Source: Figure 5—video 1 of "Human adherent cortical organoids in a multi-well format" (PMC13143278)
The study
The authors seed frontal cortex-patterned neural progenitor cells, made from human induced pluripotent stem cells, in 384-well plates, let them differentiate for weeks to months as adherent cortical organoids (ACOs), and examine their structure, cell types and activity.

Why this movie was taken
It is part of the functional description of untreated ACOs. One organoid is filmed at day 61. It was transduced with AAV1.Syn.GCaMP6s, a calcium sensor driven by the human Synapsin promoter (neurons), which brightens when calcium rises. The virus was added at day 42, and the medium was switched to BrainPhys-based medium 24 h before recording. Single panel, confocal, 20x objective, field about 150 × 100 µm. Rainbow colours give signal level, from blue (low) to red (high). The recording lasts 10 min, acquired at 4–5 frames per second according to the methods; playback is sped up. The red clock at top left (min:s) runs from 00:00 to 09:59. Scale bar 20 µm. Which of the three cell lines is shown is not stated.

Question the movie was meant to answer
Do the labelled cells show calcium changes over time, and how are any changes distributed between cells and over the recording?

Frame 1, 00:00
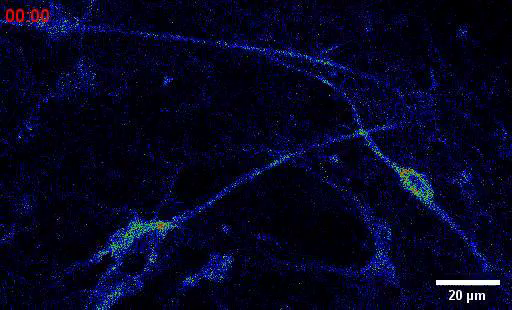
These are young human cortical neurons, 61 days into differentiation, in a network that is probably still wiring itself. Neurons hold resting cytosolic calcium near 100 nM. When one fires, voltage-gated channels let calcium in, sometimes joined by entry through glutamate receptors or release from internal stores, and pumps and exchangers then clear it. GCaMP6s reports this because calcium-bound calmodulin within the sensor restores its fluorescence. It is sensitive but slow, so closely spaced spikes merge into one transient lasting a second or more. The recording asks which neurons show such transients without stimulation, how often, and whether they rise together.

At the start, several labelled neurons stand out together against a hazy network of out-of-focus processes. One spindle-shaped neuron, its soma roughly 12 µm long, sends a process from each pole; its sensor forms a ring around a dimmer centre, probably the nucleus, from which GCaMP is normally largely excluded. A second neuron extends a process of more than 60 µm that crosses the first cell's process, though a crossing does not establish a synapse. These two somata are brightest, and an upper-left neuron with its own long process, a lower-left cell and faint cells at the left are also visible. If calcium is high in all of them, this is shared activity, but a single frame cannot separate that from greater sensor expression or better focus; only change over time can.

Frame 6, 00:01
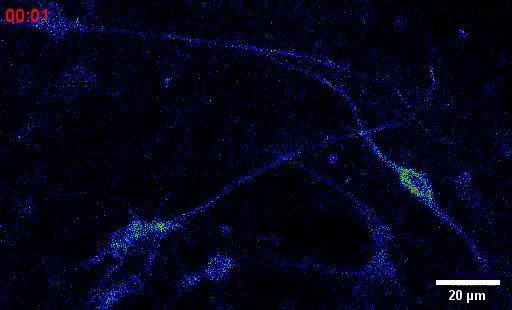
The neurons are clearing calcium, so the recording appears to have opened during shared activity. Within about a second the sensor signal falls in the spindle-shaped neuron, the neuron with the long process, the upper-left neuron and the lower-left cell alike, and no cell shows a new rise. Thin processes lose signal faster than the somata: the long process dims by a good third while its soma drops by about a fifth. That fits calcium being pumped out sooner where there is more membrane per volume, and would not be expected from a uniform imaging change.

The compact soma below, by contrast, keeps its signal, which also argues against a change in gain or focus. The hazy background falls with the active cells, probably because it contains out-of-focus processes that took part. These neurons were therefore high together, which suggests common input or mutual excitation, though one coincidence cannot prove it.

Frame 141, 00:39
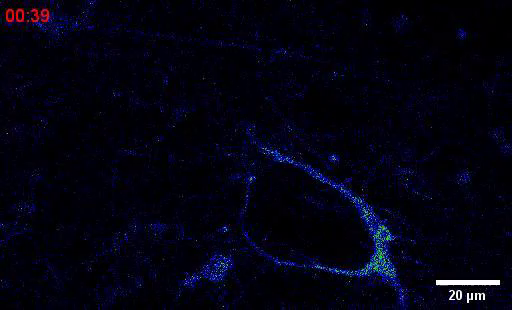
The neurons are firing at different times. The shared activity at the start clears from the neuron with the long process by about 00:07. The spindle-shaped neuron fires again on its own, weakly during that decay at 00:04 and then in a clear solo transient at 00:15, when its soma and both polar processes brighten and fade within a few seconds. The upper-left neuron's long process gives small separate rises, for example at 00:06, 00:27 and 00:38, perhaps a few spikes each.

A third neuron, near baseline until 00:38, jumps to a strong transient at 00:39: its soma and two long processes brighten together, as expected if spikes open voltage-gated channels throughout the cell. The spindle-shaped neuron and the neuron with the long process stay quiet, so this event is not shared. Solo events in three different cells suggest intrinsic excitability or separate inputs alongside whatever drove the shared activity.

The compact soma holds a steady signal, arguing against focus drift; it may be silent or unhealthy, with more sensor or higher resting calcium.

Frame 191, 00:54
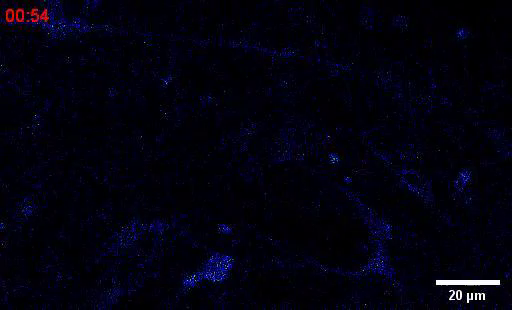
The neurons now fire together. The third neuron's solitary transient decays by 00:46 as calcium is cleared and the sensor releases it. By 00:48 it is raised again, this time with the spindle-shaped neuron, the neuron with the long process, the upper-left neuron and its long process, and previously faint cells at the left. Most of this signal is gone by 00:51, and the network is near baseline at 00:54. The compact soma stays steady throughout, so a gain or focus change cannot explain the event; it remains a non-participant.

This strengthens the earlier suggestion of shared input: these cells have both individual and collective activity. Recurrent glutamatergic synapses probably spread the burst, perhaps helped by GABA if it is still depolarising, or by gap junctions. Synaptic depression and calcium-activated potassium currents may end it. The rise falls within about two seconds, so which neuron led is unresolved.

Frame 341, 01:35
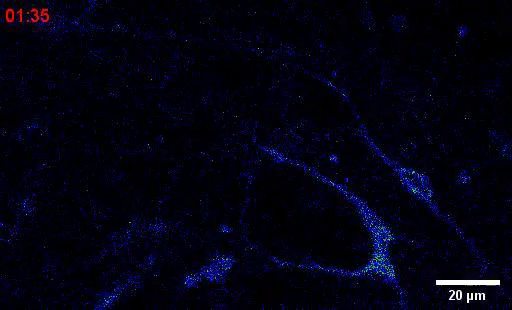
The neurons return to separate firing after the shared burst, led by the third neuron, with two long processes. It fires a train of separate transients, at about 00:58, 01:03, 01:05, 01:09, 01:13, 01:18, 01:25, 01:30 and 01:35. Many begin before calcium from the last has cleared, so its soma and processes stay raised between them. Repeated discharge every few seconds suggests an intrinsic pacemaking tendency or persistent synaptic drive.

The spindle-shaped neuron fires on its own too: once at 01:17, then repeatedly from 01:29 to 01:32 and again at 01:35, with its soma and both polar processes brightening. Its first rise comes between two of the third neuron's transients, so their overlap is unlike the 00:48 burst; weak coupling or chance could explain it. The neuron with the long process stays at baseline throughout, so no network burst occurs here. The lower-left cell begins to rise at 01:35, and the upper-left neuron gives only small events. The compact soma still shows no clear transient.

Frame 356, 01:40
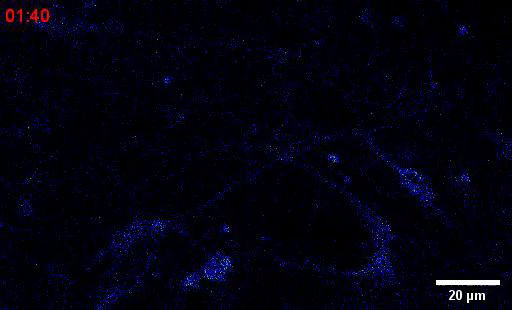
A second shared burst sweeps the network about 48 s after the one at 00:48. By 01:36 the neuron with the long process goes from near baseline to a strong transient, brightest where that process leaves the soma. The spindle-shaped neuron climbs above its existing signal, and the upper-left neuron with its long process, the lower-left cell and faint cells at the left rise too. Calcium then clears over three to four seconds, with the spindle-shaped neuron still high at 01:38, perhaps because it fired longer.

The third neuron last fired about a second before the core, and its signal falls through the burst. It may have helped start it, but its many earlier transients led to none; or calcium-activated potassium currents may have limited further firing, or a small response may be hidden in its decay. The compact soma again does not respond.

The same core cells recur, supporting synaptic coupling or common input. With no burst in between, and a further one ending at the start of the recording, a rhythm near 48 s is possible, probably set by slow recovery of synapses or excitability.

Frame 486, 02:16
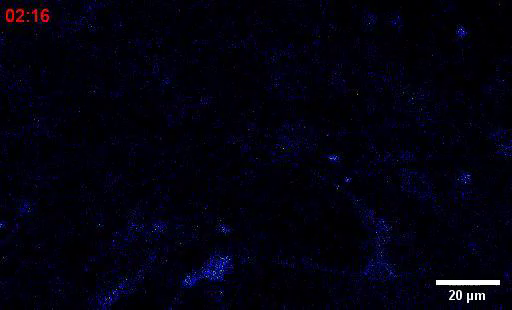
The network drops back from collective to single-cell firing. By 01:45 the shared burst has cleared and every responsive neuron is near baseline. The third neuron then fires twice, at 01:52 and again at 01:57 before the first transient has cleared, filling its soma and both long processes, and is mostly cleared by 02:04. Whatever limited it during the 01:36 burst had therefore lifted within about 16 s, which fits a temporary refractory state but does not prove one.

The upper-left neuron and its long process are raised at 01:52, low at 01:58, then raised again at 02:04 and 02:07 as the third neuron falls quiet. Its separate timing suggests its own excitability or local input, not a fixed link between the two. The lower-left cell is also weakly active from about 02:00. The spindle-shaped neuron and the neuron with the long process stay near baseline; the latter has so far been active only in shared bursts, whereas the spindle-shaped neuron also fires alone. A 48 s rhythm would predict the next burst near 02:24.

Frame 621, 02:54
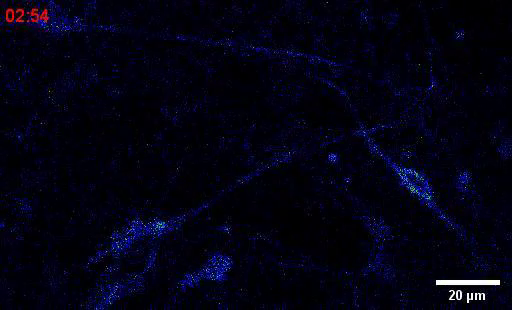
The core network fires together twice in this interval. At 02:17, about 41 s after the 01:36 burst, the spindle-shaped neuron with both its polar processes, the neuron with the long process, the upper-left neuron, the lower-left cell and the faint cells at the left go from near baseline to a shared transient. At 02:52, only 35 s later, the same cells rise again, peaking at 02:53 and already fading at 02:54. Recruitment of the same core within a second or two favours recurrent synapses or common input, and the spacing, 48, 48, 41 and 35 s, looks like a loose rhythm, probably set by recovery of synapses or excitability.

The third neuron stays silent through both bursts, without firing beforehand, so a refractory state does not readily explain its absence; its coupling to the core is perhaps weak or unreliable.

Between the bursts the spindle-shaped neuron fires alone at 02:26, when the upper-left neuron is only weakly raised and the neuron with the long process is at baseline. The compact soma is steady.

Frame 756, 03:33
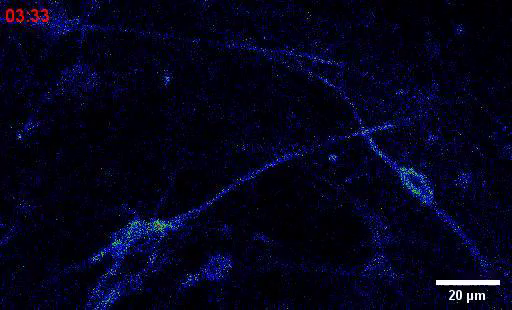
The core network begins another shared burst at 03:33, about 41 s after the one at 02:52, which had cleared by 03:00. The spindle-shaped neuron, the neuron with the long process and the lower-left cell are low at 03:31 and strongly raised by 03:33, along with the upper-left neuron and faint cells at the left. The diffuse signal rises too, while the compact soma does not, so out-of-focus labelled processes probably take part. Successive intervals of 48, 41, 35 and 41 s support a loose rhythm, as if bursts become likely once the network has recovered.

Before that, the third neuron fires alone: its soma and both long processes brighten at 03:02, 03:19 and 03:28, each fading over a few seconds. The spindle-shaped neuron gives a small transient at 03:28 to 03:29, about a second after the third neuron rises, which could be weak recruitment or chance, since it did not follow the two earlier events. As the burst starts the third neuron is low, having cleared most of the calcium from 03:28.

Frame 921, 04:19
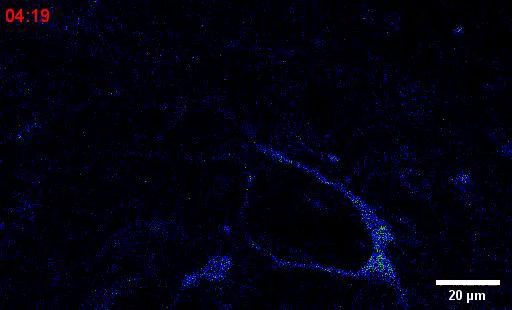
The network returns to single-cell firing, and the third neuron is again the strongest player. About a second after the core rises at 03:33 it joins the burst, its soma and long processes going from near baseline to a clear transient at 03:34. That lag suits delayed recruitment by the core, though chance firing is possible. Its firing at 03:28 had therefore not left it refractory. It fires again at 03:39, once the burst has cleared, then alone at 04:04 and, after several quiet seconds, at 04:19 while the core is silent. A thin neurite beyond its long processes brightens with it, so it is probably a branch of this cell invaded by the same spikes.

The 04:04 and 04:19 events follow no visible burst, so intrinsic excitability or separate input fits them better than drive from the core. The upper-left neuron's long process gives small rises at 03:56, 03:58 and 04:02 and is at baseline by 04:11, out of step with the third neuron.

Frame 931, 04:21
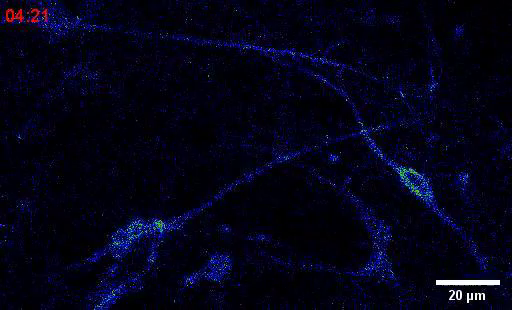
The core network fires together again, about 47 s after 03:33 and for the sixth time since the shared activity at the start. Within about a second, by 04:20, the spindle-shaped neuron, the neuron with the long process, the upper-left neuron with its long process and the lower-left cell go from near baseline to strongly raised, again too close together to identify a leader. By 04:21 the long process is dimming while its soma and the spindle-shaped neuron stay bright. Thin processes probably clear calcium faster because they have more membrane per volume.

The third neuron fired about a second before the core, and its transient falls straight through the burst, as at 01:36. Simple clearance explains this; inhibition from the core is possible but not shown. It might help trigger some bursts, but those at 02:17 and 02:52 came without it, and most of its solo transients, such as that at 04:04, led to none. Intervals of 48, 41, 35, 41 and 47 s favour a loosely regular burst rhythm. The compact soma stays unresponsive.

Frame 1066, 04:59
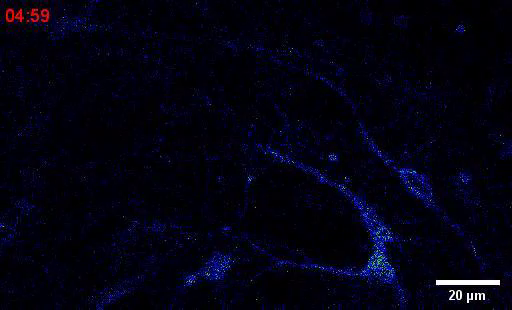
The third neuron fires again soon after the shared burst, while the core falls silent. By 04:28 the core neurons are near baseline, but the third neuron has fired at 04:27 and fires again at 04:32, its soma and both long processes brightening each time; calcium then clears to baseline by about 04:41. It also fired some seconds after the 03:33 burst, so delayed drive from the core is possible, although this cell often fires without a preceding burst.

At 04:50 a fine neurite beyond the far end of the long process brightens by itself for a few seconds, with every core soma and the upper-left neuron near baseline. It therefore probably belongs to another neuron whose soma lies out of view. The upper-left neuron gives small separate rises at 04:39 and 04:45.

The third neuron is in another strong transient from 04:58 that includes its thin branch. The spindle-shaped neuron starts to rise at the same moment and is moderately raised by 04:59, while the neuron with the long process stays near baseline, so this is at most partial recruitment, as at 01:35. The compact soma remains steady.

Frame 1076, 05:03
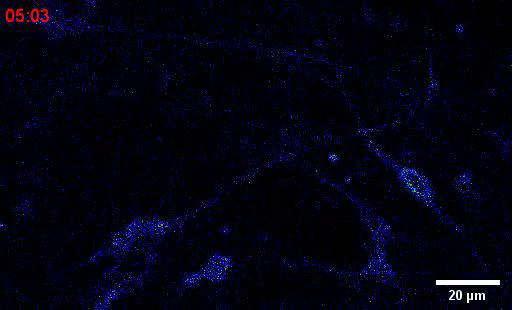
The core network fires together for a seventh time, about 40 s after the sixth. By 05:00 the neuron with the long process jumps from near baseline to a strong transient, again strongest where that process leaves the soma, and the upper-left neuron, its process and the lower-left cell rise with it. The spindle-shaped neuron was already raised at 04:59 and climbs further. It was also active just before the 01:36 burst, so it may sometimes be recruited early, though most of its solo transients led to no burst.

By 05:03 calcium is largely cleared from the long process but lingers in both somata, again fitting faster clearance in thin neurites. The fine neurite near its far end peaks only by 05:02, too late for spike conduction along that process. Having fired alone at 04:50, it probably belongs to another cell that is recruited slightly later.

The third neuron, which fired about two seconds before the core, shows calcium falling through the burst, while the compact soma stays steady.

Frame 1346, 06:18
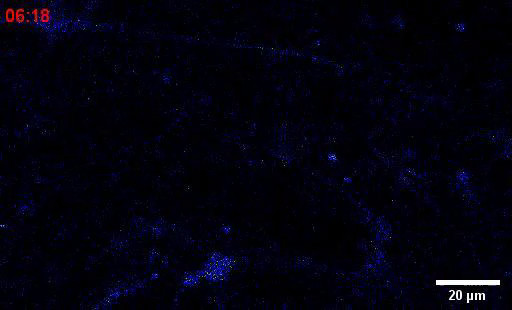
The core fires in another shared burst within this interval, between stretches of cell-by-cell firing. At 05:43, about 43 s after the last burst, the neuron with the long process, the upper-left neuron, the lower-left cell and the faint cells at the left rise together, peaking at 05:44. The spindle-shaped neuron is raised one to two seconds earlier, at 05:41 to 05:42, as it was before the 01:36 and 05:00 bursts, so it may be among the first cells recruited when a burst builds slowly. Calcium has cleared by about 05:51.

The third neuron is silent through that burst, as at 02:17 and 02:52, yet fires strongly at 05:05, 05:17, 05:30, 06:00 and 06:05, filling its soma, both long processes and thin branch. With the core near baseline at 06:00 and 06:05, intrinsic excitability or separate input fits these events best.

The spindle-shaped neuron also fires alone at 05:16, 05:31 and 05:37. The upper-left neuron and lower-left cell give small separate rises, the latter still modestly raised at 06:18. The compact soma remains steady.

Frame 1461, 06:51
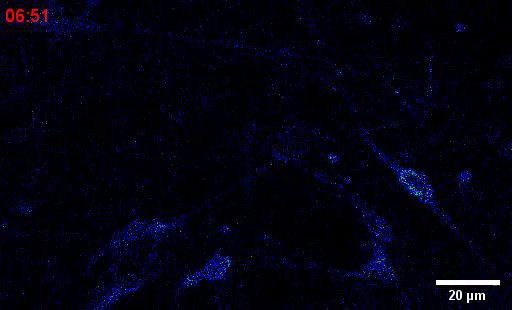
The neurons fire separately for most of this interval, then the network fires together. The third neuron fires at 06:27, 06:36 and 06:40, calcium filling its soma and both long processes each time. The spindle-shaped neuron has its own clear transient at 06:31, about three seconds after the third neuron's, but does not follow the next two, so any coupling is unreliable. The lower-left cell is raised around 06:23, and the upper-left neuron's process at 06:24, 06:34 and 06:45, when the third neuron is low; mutual inhibition could produce such alternation, but so could chance, and both were raised together at 01:52.

At 06:46 the spindle-shaped neuron starts to rise, and by 06:48 the neuron with the long process, the upper-left neuron, the lower-left cell and the third neuron join, with a peak in the core at 06:49. This burst comes 65 s after the previous one, the longest gap so far. By 06:51 the long process is nearly dark while the somata are still raised, again fitting faster clearance in thin neurites. The third neuron, silent in the previous burst, takes part here. The compact soma stays steady.

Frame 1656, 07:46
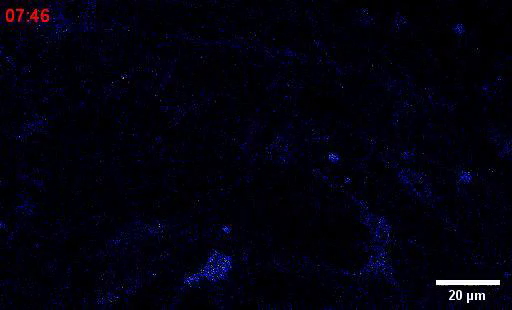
The cells fire in turn, with no shared burst. The core clears calcium by 07:00, ending the burst that began at 06:48, and the neuron with the long process stays at baseline from then to 07:46. The third neuron is again active: it fires at 06:52 while the burst is still clearing, then falls quiet for half a minute before transients at 07:24, 07:33 and 07:41 that fill its soma and processes.

The spindle-shaped neuron fires alone at 07:14, more strongly at 07:27, when its signal runs from soma to both polar processes, and weakly at 07:34. Because the neuron with the long process does not rise with it, these are its own discharges, not partial bursts. It rises about a second after the third neuron at 07:33 to 07:34 but not after the others, so a fixed link is unlikely.

At 07:18 to 07:19 the upper-left neuron is active alone along its whole long process, and again at 07:35. The lower-left cell is modestly raised around 07:15 and 07:28. The compact soma remains steady, so the quiet in the core is not lost focus.

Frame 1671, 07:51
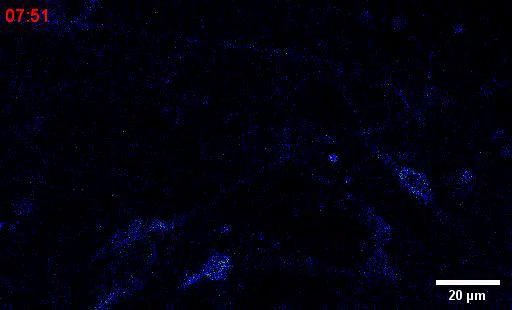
The core network fires in a clear shared burst, about 59 s after the one that began at 06:48. The spindle-shaped neuron, the neuron with the long process, the upper-left neuron and the lower-left cell are near baseline at 07:46, and calcium fills their somata and processes by 07:47. The spindle-shaped neuron shows no head start here, so early recruitment is not a consistent role for it.

Calcium entry takes about a second, but clearance takes several. The long process is nearly dark by 07:50, while both somata remain raised, the spindle-shaped one still at 07:51, again fitting faster clearance in thin neurites. The fine neurite near the far end of the long process is still bright at 07:48, when the long process has lost about half its signal, as after 05:00; later recruitment of another cell could explain it.

The third neuron stays faint. It had fired at 07:41 and cleared by 07:46, so recent activity could have left it less excitable, but it also missed bursts with no firing beforehand, which favours weak or unreliable coupling. The compact soma is steady.

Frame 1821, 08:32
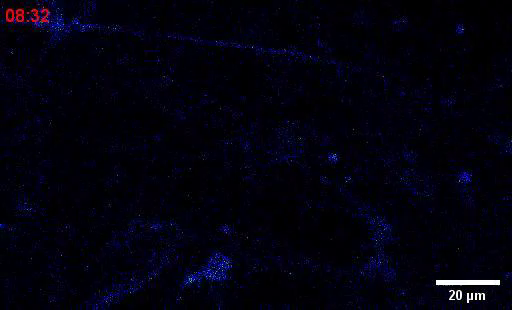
The network goes back to single-cell firing, with several neurons active in turn. Calcium from the burst has nearly cleared from the spindle-shaped neuron by 07:52, but it fires again by itself at 07:54, soma and polar processes brightening, and gives smaller solo transients at 08:08 and 08:19. Its earlier solo firing also came soon after some bursts, at 00:04 and 02:26, perhaps a rebound or residual excitation that does not recruit the rest. The neuron with the long process stays at baseline, so the core does not fire together.

The third neuron, near baseline at 08:04, is in a strong transient at 08:10 that fills its soma and both long processes, and fires again at 08:27. It stayed faint in the 07:47 burst yet fires strongly with the core quiet, again favouring intrinsic excitability or separate input.

The upper-left neuron gives repeated short transients along its whole long process, the clearest at 08:16 and 08:19, with weaker ones at 08:25 and 08:31 to 08:32. The lower-left cell is modestly raised around 08:23 to 08:26. The compact soma stays steady.

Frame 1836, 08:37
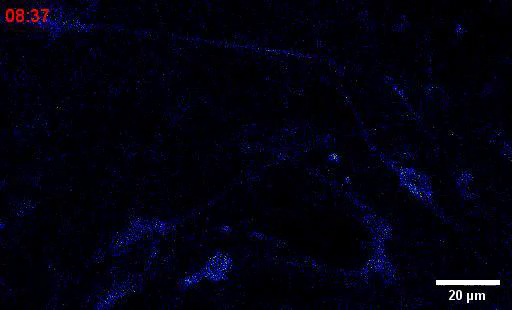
The core network fires together again, about 47 s after the 07:47 burst, and this time the third neuron joins. By 08:34 calcium fills its soma and both long processes, together with the spindle-shaped neuron, the neuron with the long process, the upper-left neuron and the lower-left cell. The third neuron had been at baseline at 08:32, and it also joined at 00:48, 03:34 and 06:48, so its coupling is better described as unreliable: spike threshold may sometimes be reached, perhaps depending on its excitability or recent synaptic drive.

Its calcium is already falling at 08:35 while the spindle-shaped neuron is still climbing, suggesting a shorter discharge or faster clearance. The long process is nearly dark by 08:37, with somata still raised.

The upper-left neuron and lower-left cell were active just beforehand and could have helped trigger the burst, though such activity often leads to none. The fine neurite again peaks about a second after the first rise. It has not brightened when the upper-left neuron fired alone, so it is probably not that neuron's continuation but part of another cell. The compact soma stays unresponsive.

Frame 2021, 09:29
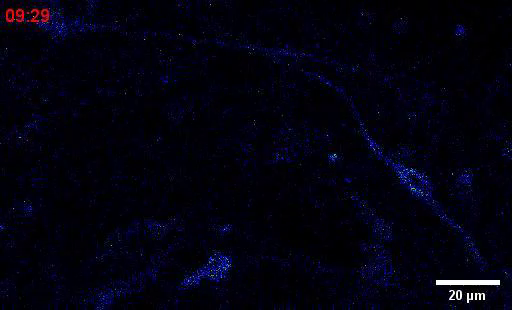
The network leaves the shared burst and returns to separate firing, with the third neuron and the spindle-shaped neuron most active. Calcium has largely cleared from the core by 08:45, though the spindle-shaped neuron gives a solo transient at 08:43. The third neuron fires strongly at 08:49, 09:03 and 09:18, each time filling its soma and both long processes and fading within several seconds.

The spindle-shaped neuron fires at 09:04, about a second after the third neuron, then in a cluster at 09:10, 09:12 and 09:14 while the third neuron is low. Its polar processes brighten while the neuron with the long process stays at baseline. After bursts, thin processes empty first, so this is its own recent firing. The two cells are raised together at 09:03 to 09:04 and apart at 09:12 and 09:18, so neither a fixed excitatory link nor reciprocal inhibition is evident.

By 09:29 the spindle-shaped neuron is rising again, with the upper-left neuron weakly active and the neuron with the long process still at baseline. The upper-left neuron also gave small transients at 08:40, 08:53 and 09:10. The compact soma stays steady.

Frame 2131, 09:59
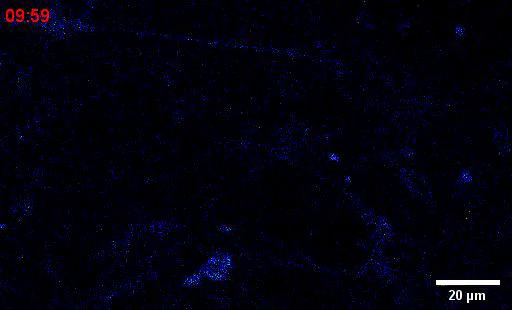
The core fires one more shared burst, then the recording ends in sparse, separate firing. At 09:30, about 56 s after the 08:34 burst, the neuron with the long process, the upper-left neuron, the lower-left cell and the faint cells at the left rise together. The spindle-shaped neuron was already raised a second before, as before the 05:00, 05:43 and 06:48 bursts, so it is often, though not always, recruited early. The third neuron stays silent.

The spindle-shaped neuron fires again by itself at 09:34, before its burst calcium has cleared, and nears baseline by 09:39. The third neuron then has a solo transient at 09:38, largely cleared by 09:43. The upper-left neuron gives small rises at 09:34 to 09:39, 09:45 and 09:54, overlapping both cells.

By 09:59 most cells are near baseline, 30 s after the last burst, which is within the gaps seen before. Twelve bursts since the start came 35 to 65 s apart, about 47 s on average, so the rhythm is loose but not random-looking. The compact soma never showed a transient. The labelled neurons thus combine individual activity with recurring, probably synaptic, network bursts.

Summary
These human cortical neurons combine individual firing with recurring network bursts. Spikes presumably open voltage-gated calcium channels, GCaMP6s brightens in somata and processes, and pumps and exchangers then clear the calcium. A core made up of the spindle-shaped neuron, the neuron with the long process, the upper-left neuron and the lower-left cell was high together at 00:00 and rose together around 00:48, 01:36, 02:17, 02:52, 03:33, 04:20, 05:00, 05:43, 06:48, 07:47, 08:34 and 09:30. Calcium rose within about one to two seconds and mostly cleared over several more. Gaps of 35–65 s, about 47 s on average, make a loose rhythm, probably set by recovery of synapses or excitability. Recurrent synapses or common input probably recruit the core; in networks grown from dissociated human cerebral organoids, blocking non-NMDA glutamate receptors abolished similar synchronised bursts (PMC6739638).

Between bursts, cells fired separately. The third neuron had some 43 transients, most of them outside bursts. The spindle-shaped neuron fired alone about 20 times, and the upper-left neuron gave frequent small events. By 09:59 most cells were near baseline, with no visible lasting change in behaviour.

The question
Yes, labelled cells show repeated calcium changes without an applied stimulus during the recording, and in this field their distribution is clear. The neuron with the long process was active only in the shared bursts; the spindle-shaped and upper-left neurons fired in all of them and also alone; the third neuron fired mostly on its own schedule; and the compact soma never visibly responded, which argues against focus or gain changes. Bursts recur throughout, with somewhat longer gaps after 05:43. Leaders cannot be resolved below about a second, calcium does not count spikes, and one field cannot represent the organoid.

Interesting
1. Of the twelve bursts after the start, the third neuron fired with or just after the core in four (00:48, 03:34, 06:48, 08:34), one to two seconds before it in three (01:36, 04:20, 05:00) and stayed silent in five. Firing within about a second of a burst was commoner than its own rate would predict by chance, so it is probably weakly coupled to the core. Its apparent alternation with the spindle-shaped or upper-left neuron was no stronger than chance, so inhibition between them is not supported. I am confident of the pattern, not the cause. Paired patch recordings and glutamate and GABA receptor blockers could test it.

2. The spindle-shaped neuron rose at least a second before the neuron with the long process in five bursts (01:36, 05:00, 05:43, 06:48, 09:30), but not in the others, and most of its solo events led to none. It may be easily recruited as a burst builds, or contribute to starting it. Confidence is moderate to low. Faster imaging, or stimulating this cell alone, could tell.

3. The long process dims before its soma (04:21, 05:03, 07:50), so thin neurites probably clear calcium faster; I am fairly confident. The fine neurite near its far end often brightens about a second late, fired alone at 04:50 and does not follow the upper-left neuron, so it probably belongs to another cell. Sparse labelling could confirm this.

4. The compact soma stays steady and lacks the clear dimmer centre of the spindle-shaped neuron. It may be silent, immature, unhealthy or simply autofluorescent; in mouse brain slices, injured neurons filled with GCaMP did not join network activity (PMC11232372). Confidence is low. Depolarisation with potassium, a viability dye and nuclear staining would help.

